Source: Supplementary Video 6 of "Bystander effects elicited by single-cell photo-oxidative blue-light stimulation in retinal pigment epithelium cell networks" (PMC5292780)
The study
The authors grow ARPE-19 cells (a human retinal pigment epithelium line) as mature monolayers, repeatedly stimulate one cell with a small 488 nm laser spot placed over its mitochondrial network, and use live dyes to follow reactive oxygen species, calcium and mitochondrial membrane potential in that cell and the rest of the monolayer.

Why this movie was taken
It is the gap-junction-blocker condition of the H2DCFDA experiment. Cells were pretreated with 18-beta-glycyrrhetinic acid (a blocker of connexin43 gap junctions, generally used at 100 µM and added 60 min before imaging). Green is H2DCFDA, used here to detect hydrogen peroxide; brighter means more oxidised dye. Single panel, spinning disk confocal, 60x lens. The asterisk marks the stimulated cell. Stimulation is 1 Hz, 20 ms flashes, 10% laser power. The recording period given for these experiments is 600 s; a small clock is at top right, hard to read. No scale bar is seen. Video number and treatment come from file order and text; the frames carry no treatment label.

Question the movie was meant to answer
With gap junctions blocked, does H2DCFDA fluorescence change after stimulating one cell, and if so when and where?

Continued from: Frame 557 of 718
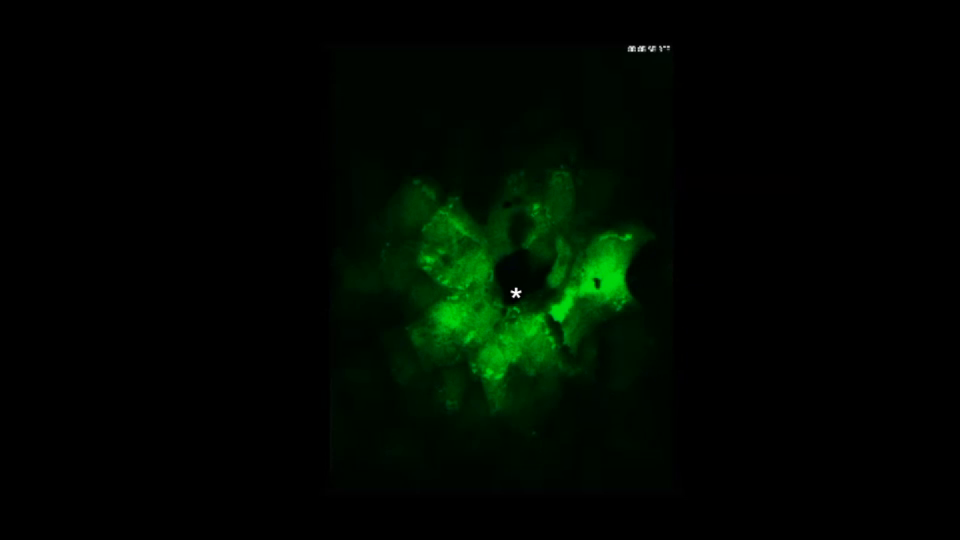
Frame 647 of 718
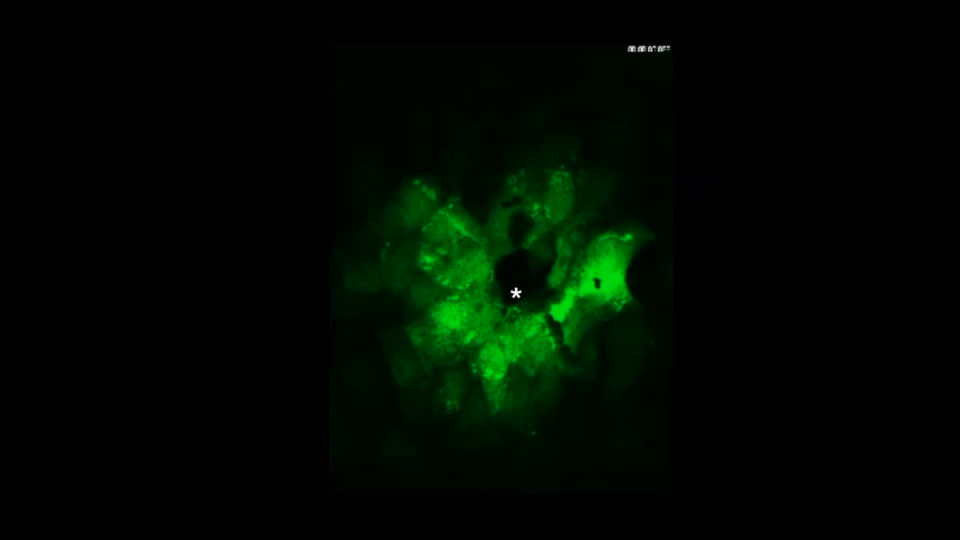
Oxidation is still spreading through the outer monolayer about six minutes after the burst, at much the same pace as before, while the inner responders have stopped gaining. Dim cells beyond the bright cluster gain a quarter to two fifths more oxidised H2DCFDA, and their outlines become easier to follow on several sides, without a sharp front. Signal clearly above background now covers a little under half of the visible field, so the multicellular response has not reached a plateau even though its centre has.

The inner responders barely change: the elongated cell and the cells above and below the target fade slightly, while the cell with the hole holds steady near the display limit. Bleaching or dye loss there now probably equals or exceeds new oxidation. Exhausted reduced dye could also flatten the signal, so peroxide production need not have stopped.

Puncta in the outer cells above the target stand out more, consistent with dye retained or concentrated in vesicles or mitochondria. The target and the dark area beyond the hole remain dark and sharply bounded. Neither visibly takes up dye from its bright neighbours, although leak or export could hide slow entry. The response therefore remains patchy and multicellular despite the blocker, whose effectiveness this movie cannot verify.

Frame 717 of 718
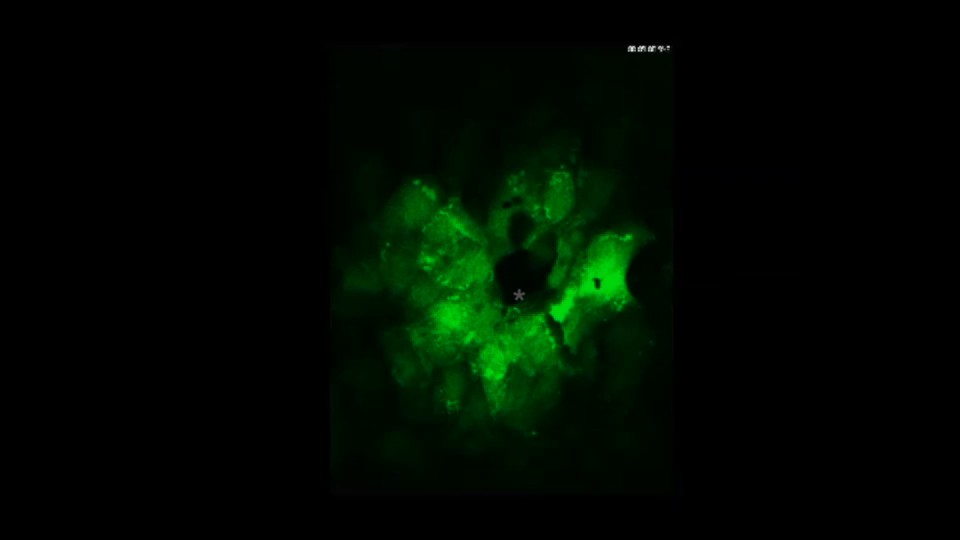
The recording ends, about eight minutes after the burst, with oxidation still advancing in the outer monolayer. Second-row and farther cells on several sides gain another 15 to 25% of oxidised H2DCFDA in under a minute and the gaps between them fill in, so that roughly half of the visible field is above background; no sharp front appears. The inner responders hold steady or fade by up to a tenth, so bleaching or dye loss probably balances new oxidation there, or their reduced dye is nearly used up; near-saturation could hide small changes in the brightest one.

The target never recovers signal, and it ends darker than many weakly responding cells, which supports loss of its usable dye rather than a return to a healthy baseline. The large dark area beyond the hole has never visibly responded along its sharp edge, so my calling it a cell may be wrong: it could be a gap in the monolayer.

Despite the blocker, oxidation therefore followed the target's burst in neighbours, slowly and patchily over several cell rows, and had not stopped spreading. An extracellular signal relayed between cells fits, but residual coupling remains possible without a test of the block. Slow dye oxidation by the imaging light may add to the faintest distant gains.

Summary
ARPE-19 cells form a monolayer coupled by connexin43, and antioxidant enzymes keep their peroxide low. H2DCFDA accumulates signal as it is oxidised, so it reports oxidation history rather than momentary peroxide. Times follow the on-screen clock; the minute captions run progressively late against it.

For the first minute the cells stayed near dark, probably a baseline. The stimulated cell then flared within seconds (frames 91–101), probably as light-excited mitochondria overwhelmed its scavengers, though the laser may also have oxidised dye directly. Its signal peaked about 15 s after onset (frame 111), fell to near background within another minute and never returned. The first neighbours began brightening about 30–40 s after the burst (frames 129–145), while the target was still fading. They went on to reach two to three times the target's peak, so they were almost certainly oxidising their own dye. Outer cells joined slowly over the following minutes. At the end, eight minutes after the burst, inner cells had levelled off or were fading, but outer cells were still gaining and about half of the field was above background.

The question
Yes: H2DCFDA fluorescence changes in the target and then in many unstimulated cells. The rise is target-only at frames 101–121, appears faintly in the nearest cells by 129–145, surrounds the dark target at 185–187, and extends outward through 233, 287, 377 and 467 to 717, with no overall plateau. It is slow, patchy and without a sharp front. Weak early signals in neighbours could be hidden by compression, so their onset is a latest estimate.

It only partly answers whether gap junctions matter. Spread despite the blocker suggests another route, such as relayed peroxide or ATP; in ARPE-19, mechanically started calcium waves still cross about ten cell layers with junctions blocked by a related compound (PMC4466493). But block was not verified here, and the drug is not clean: in arterial endothelium 18-beta-glycyrrhetinic acid also inhibits IP3-driven calcium release and depolarises mitochondria (PMC9328419). A companion movie (Supplementary Video 5), whose treatment is not labelled, shows the same sequence, with a target that flares and goes dark and a spreading response; its first neighbour brightens about 10–20 s after the target. If that is the unblocked case, blocking may delay onset, but two single recordings with different background levels cannot show it. Labelled untreated and unstimulated monolayers are needed to judge delay and exclude imaging-driven oxidation.

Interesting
First, the target loses its signal and stays dark among bright cells (187–717), and a dark oval later appears in the region just above it, where signal had been present. Membrane leak is likely for the target, though bleaching or export could contribute; the second oval could instead be a dye-excluding nucleus. Propidium iodide, a second cytosolic dye and a nuclear stain would test this. Confidence: high for the loss, moderate for leak.

Second, bright puncta emerge in responders. In the cell above the target they at first dim less than the diffuse signal (467), but by the end they have faded to about half as well; in outer cells they are still strengthening. They may be lysosomes or vesicles trapping dye, or oxidising mitochondria. LysoTracker, a mitochondrial marker and a mitochondria-targeted peroxide sensor would distinguish them. Confidence: high for puncta, low for identity.

Third, recruitment is uneven: some cells lead, others lag, and an area beside the brightest cell stays dark. Antioxidant capacity, dye loading or a monolayer gap could explain this. The dye itself reacts poorly with peroxide alone and can be oxidised by cytochrome c released from damaged mitochondria (PMC9329753), so a bright cell is not proof of high peroxide. Ratiometric HyPer7 with pH control, a border marker, and extracellular catalase or apyrase would test cell differences and the signal's route. Confidence: high for unevenness, low for cause.

